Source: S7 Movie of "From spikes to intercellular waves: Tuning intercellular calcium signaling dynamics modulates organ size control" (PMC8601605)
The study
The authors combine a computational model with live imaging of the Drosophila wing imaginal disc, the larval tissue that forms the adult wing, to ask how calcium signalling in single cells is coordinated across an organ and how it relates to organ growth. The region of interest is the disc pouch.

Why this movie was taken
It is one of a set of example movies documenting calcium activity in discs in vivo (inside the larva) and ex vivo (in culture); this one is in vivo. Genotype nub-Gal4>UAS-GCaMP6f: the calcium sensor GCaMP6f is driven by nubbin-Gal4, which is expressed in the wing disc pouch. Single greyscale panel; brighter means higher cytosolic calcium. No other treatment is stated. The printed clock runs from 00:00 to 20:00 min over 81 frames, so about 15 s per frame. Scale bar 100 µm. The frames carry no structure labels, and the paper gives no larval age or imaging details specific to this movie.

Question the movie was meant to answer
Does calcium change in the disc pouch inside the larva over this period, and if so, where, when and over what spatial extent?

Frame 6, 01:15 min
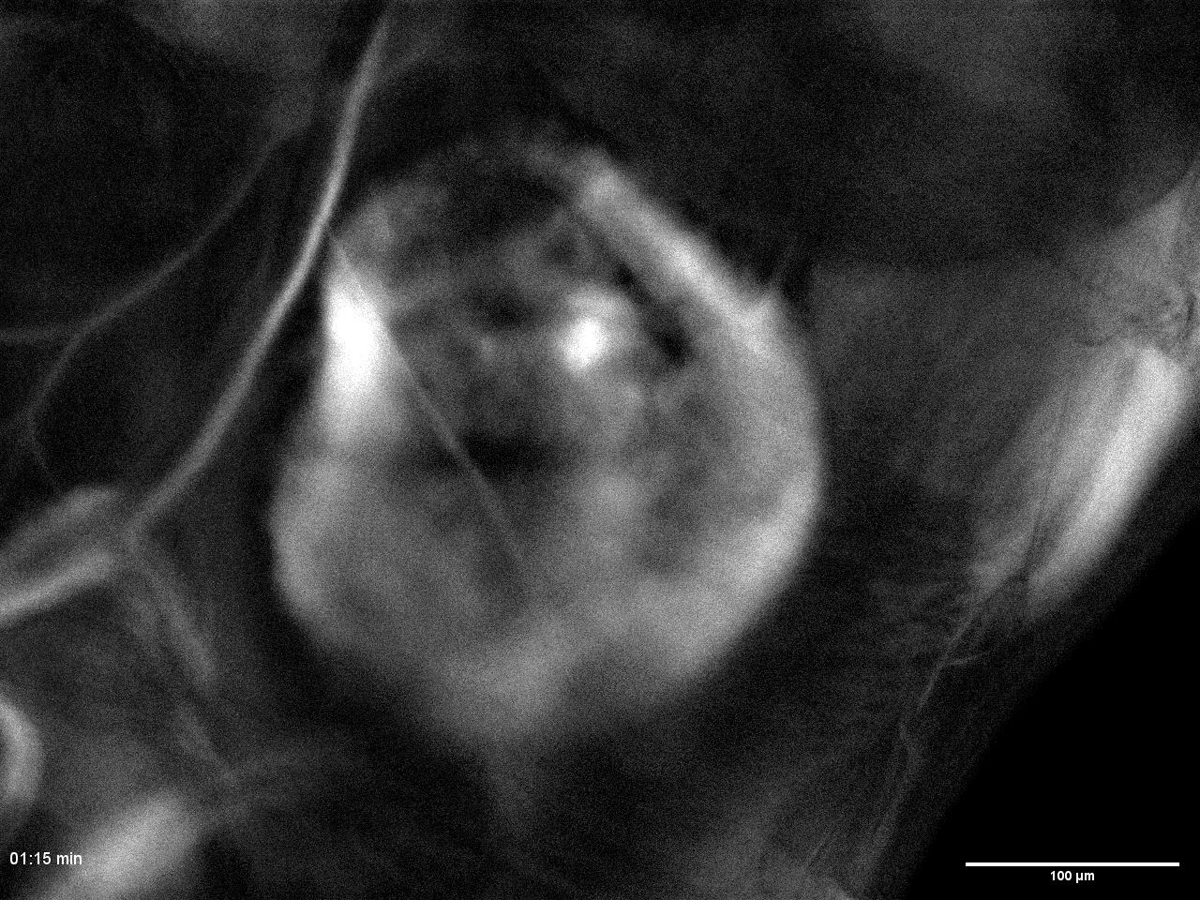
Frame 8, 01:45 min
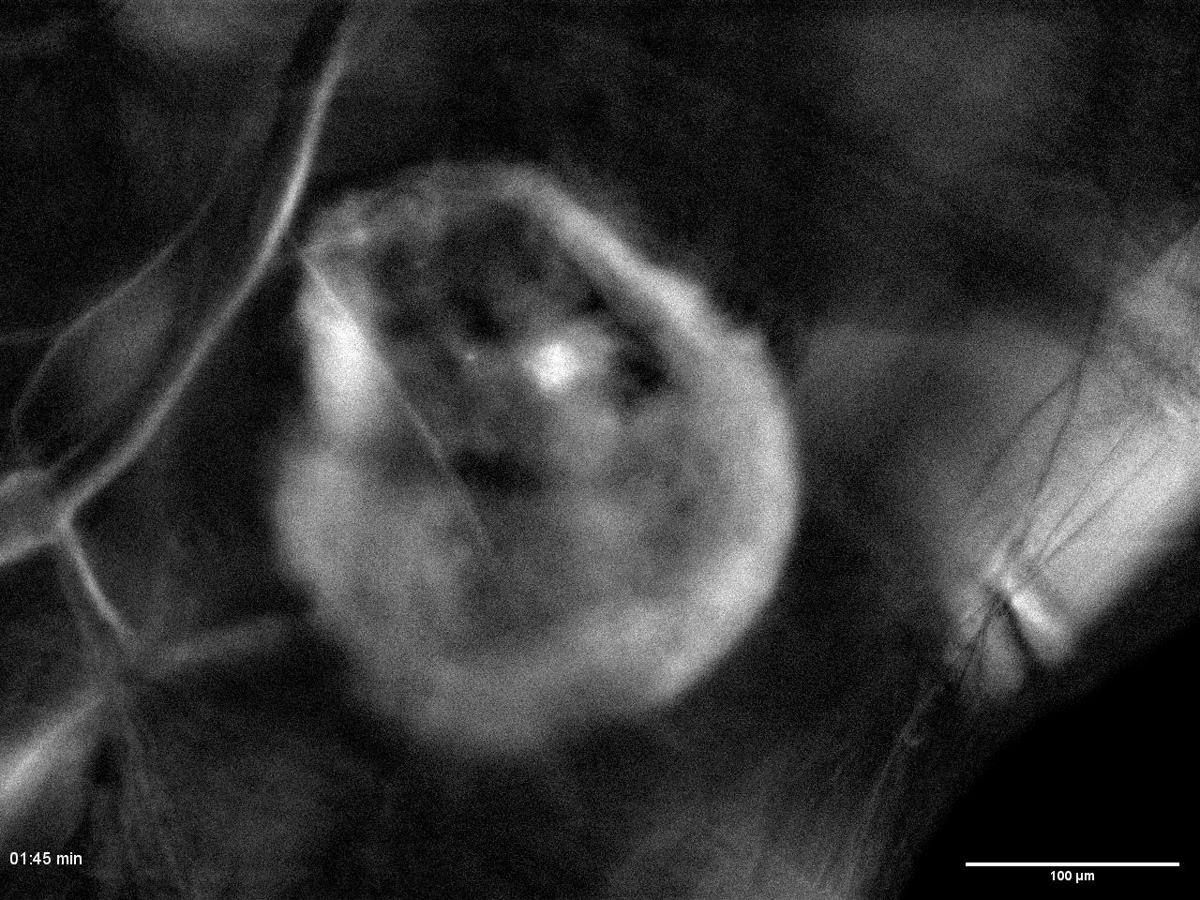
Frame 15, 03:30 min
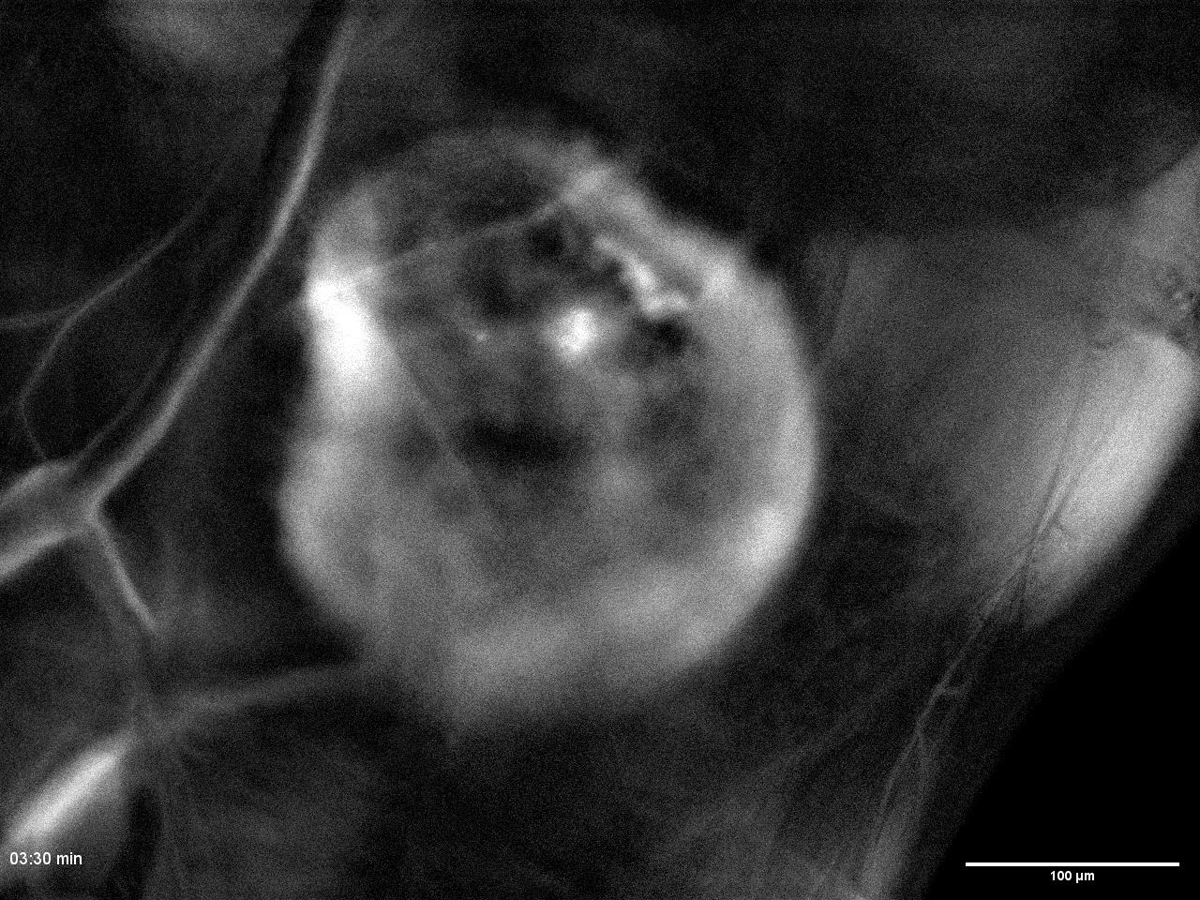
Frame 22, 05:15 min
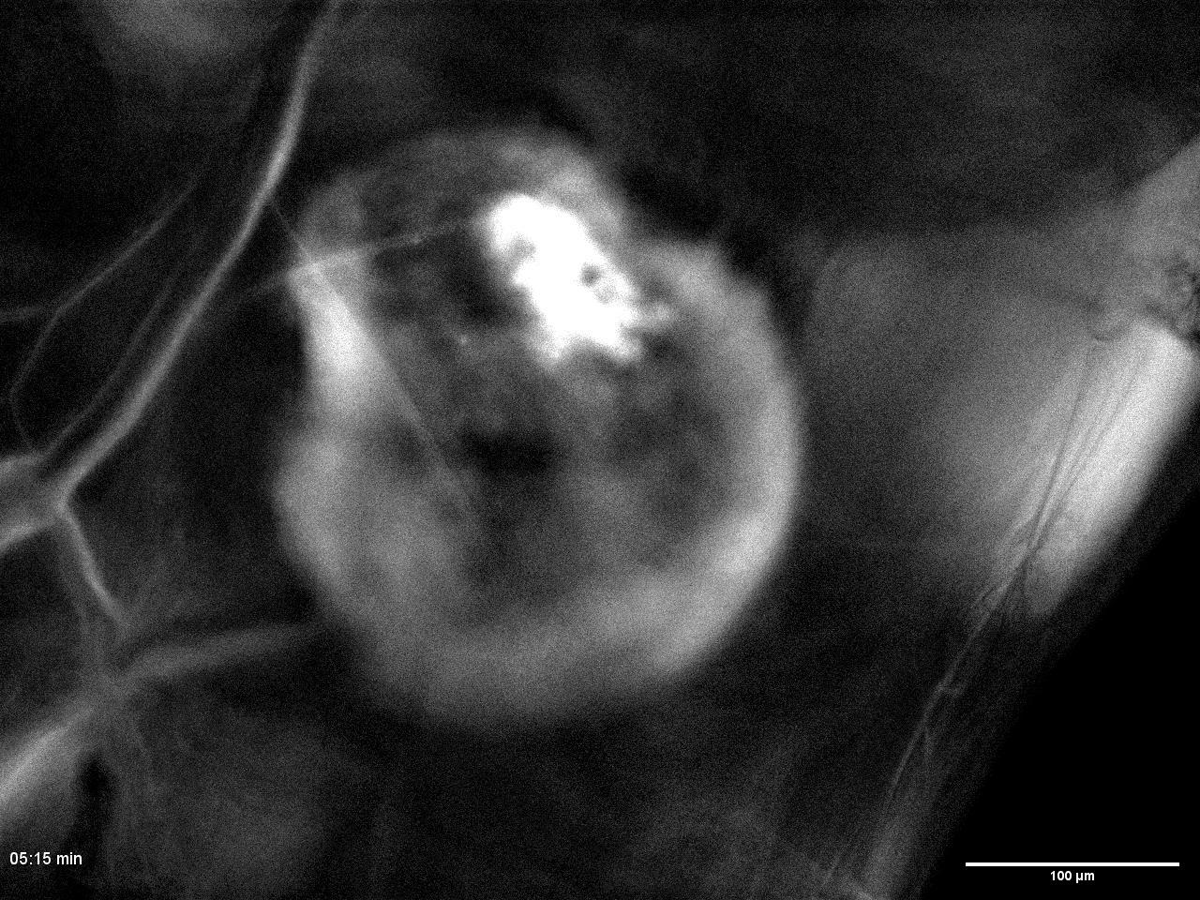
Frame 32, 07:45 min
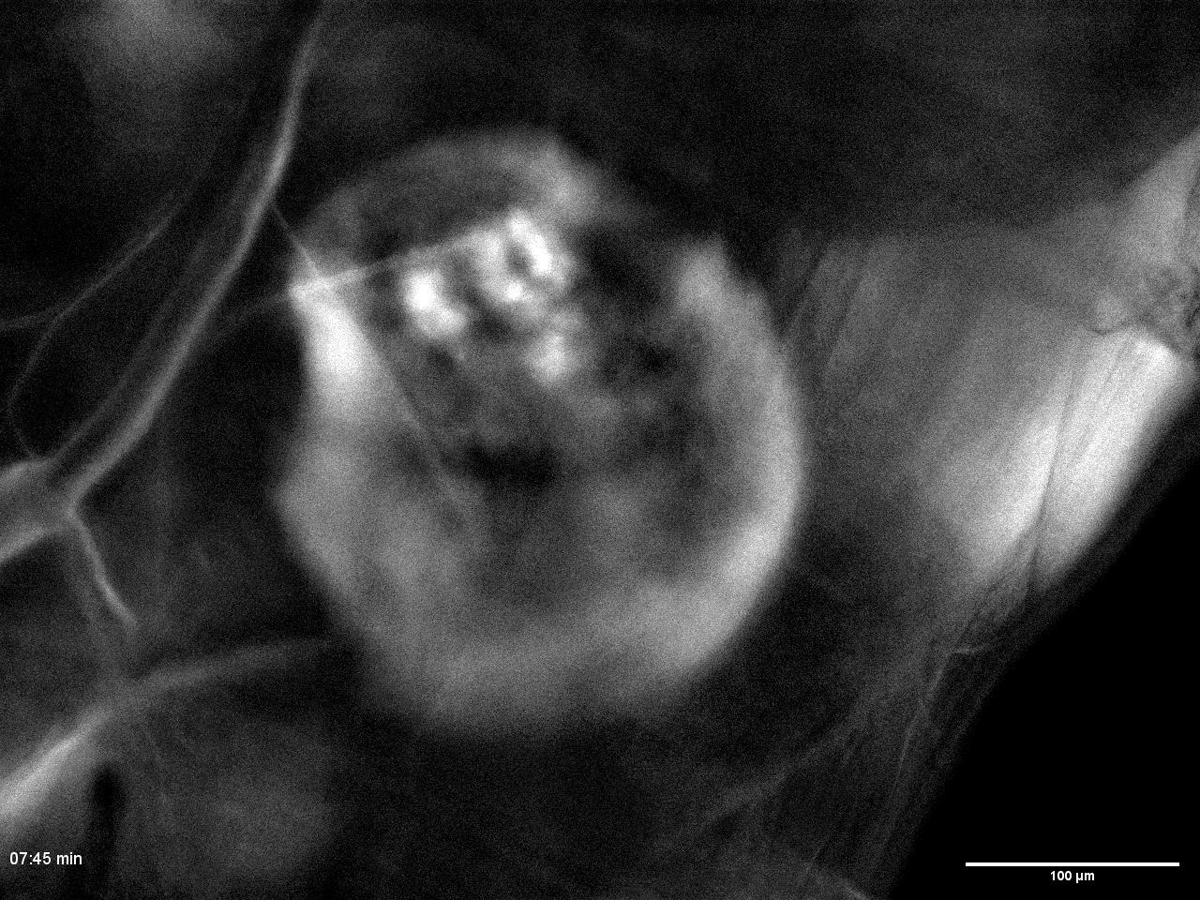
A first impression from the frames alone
A slow inward notch of the disc rim precedes, accompanies and relaxes around the calcium wave in the same sector. Seen: the rim flattens by 01:00-01:15 and gains a corner by 01:30-02:45, before the first specks at about 03:00. It is concave beside the active cells at 04:00, stepped from 04:30 to about 08:30 while the wave spreads and breaks up, and convex again by 09:45 as the response ends. The notes treat this shape change mainly as tilt, but it is slower than the abrupt body-wall shifts and sits in the wave's own sector. Established: mechanical stress can trigger calcium waves in this tissue after a delay. Inference: sustained local indentation by a neighbouring organ may have started and confined the wave, which would fit the lack of waves after brief whole-disc shifts. Calcium-driven contraction could deepen the notch but does not explain its early start. Coincidental rolling of the disc, carrying the active cells out of focus, is the main alternative.

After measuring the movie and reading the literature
Wing-disc notch may be a changing view
In one movie of a living fly larva, the edge of the wing disc flattens about two minutes before a calcium wave starts beside it, but the later closing of this notch flickers between frames while neighbouring cells barely move, so the notch may be largely a tilting disc seen in changing section, and whether it triggers the wave is untested.

Two tests that would settle this cannot be run: there is no depth information to separate tilt from deformation, and there is one notch and one wave, so a link between them cannot be tested. An indirect focus test, comparing the notch with tracheal and body-side sharpness, came out null.

What is seen. In this larva the upper-right rim of the pouch moves inward by about 25 µm in the first 1.5-2 minutes (139 to 114 µm) and then holds. The first wave cells light up just inside it at 03:15-03:30 and the bright area peaks at 05:30. The edge leads the wave, so wave-driven contraction cannot explain the beginning. Two facts weaken the suggestion that an indentation started it. A bright calcium patch is present in the first frame, when the rim is round, and the early shift also involves the north-west interior.

The closing speaks against a simple dent springing back. Between 07:45 and 08:30 the rim is missing, faintly bridges the gap around a dark oval, weakens, then strengthens. That is one reversal and the brightness change is modest, but the active cells, bright spot and east rim move less than about 5 µm meanwhile. In radial kymographs the old rim fades and a new one appears further out, and straight crease-like lines appear at about the same time. A tilting disc fits best, at about 55%, but this is inference. Against it, the south and east rims stay put, the early shift is smooth and largest near the rim, and edge position does not follow pouch shift. The flicker says nothing about the cause of the early flattening.

Other movies give no support for a rule: 0 of 4 show a notch followed by a wave in the same sector. By eye, S6 reshapes its west rim without a wave there, S5 changes outline without a regional wave, S8 shows no obvious notch, and S3 has waves without a notch ex vivo. Only S7 has an in vivo wave, and automated contours failed, so this is weak evidence.

The source paper does not discuss shape in the passages read or in Fig 1C. The nearest paper, PMC4980486, already reports these waves after imposed mechanical stress (10/16 discs) and sometimes after strong larval movements. A natural local deformation as trigger would be new, but I give it about 12%.

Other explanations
1. Local indentation by a neighbouring structure triggers the wave (first reader; about 12%). For: 1.5-2 min lead, same sector, published mechanical trigger. Against: no structure seen pressing (space outside is dark; a non-fluorescent one cannot be excluded), calcium already high in frame 1, closing not seen as displacement, 1 event. Trigger untested.
2. Real deformation by posture or muscle, alongside the wave without causing it (about 20%). For: displacement decreases from rim to interior. Against: closing flickers; S6 reshapes without a wave, which fits deformation without triggering.
3. A dark object passing in front of or below the rim, hiding it (about 5%). For: the dark oval at f33-40. Against: no outline can be followed outside the disc.
4. Calcium-driven contraction deepens the notch (about 5%). For: gap largest at f28-32, late in the wave. Against: the shift preceded onset and the gap is missing signal.
5. Segmentation or registration error only (about 3%). Against: visible in raw frames.
Chance co-location of one notch and one wave is plausible (inference).

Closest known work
PMC4980486 (nearest; passages read): slow wing-disc calcium waves in vivo after mechanical stress; blunt punching gives an immediate local rise, then a wave within 30 min in 10/16 discs; waves sometimes seemed to follow strong larval movements; first seen only in squeezed larvae. Same: slow regional wave, delay of minutes, mechanical trigger including movement. Differs: imposed blows, no rim-shape measurement reported in the passages read. What would be left as new: a natural, local rim deformation placed and timed against wave origin, which S7 does not establish.
PMC5317010 (passages read): confined spikes in vivo, waves ex vivo; Gd3+ did not inhibit oscillatory waves; calcium linked to actomyosin. Differs: no deformation before waves.
PMC8601605 (source, passages read): the wave class, not shape. None of the titles and abstract openings from 5 searches reports a notch preceding a wave.

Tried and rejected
Convex-hull masks broke where dark interior opened to the outside; only their calcium area was kept. A first polar edge used a wrong centre; a check returned nothing; a check crashed. Gradient contours missed the S7 notch. The threshold-bow version found it (14.5 µm range at 60 deg, though 104 deg gave 17.0) but leaked in S5, S6 and S8, so no quantitative cross-movie claim is made. Correlations with pouch shift and with tracheal or body sharpness were null, which counts against, or fails to support, the tilt reading. Body-wall tracking lost its target (matches near 0.5, often at the search limit). Wholesale frame duplication excluded (all consecutive differences above 10); the wave core saturates, so amplitude is not used. Not possible here: volumetric imaging, a structural marker, local indentation, more larvae.

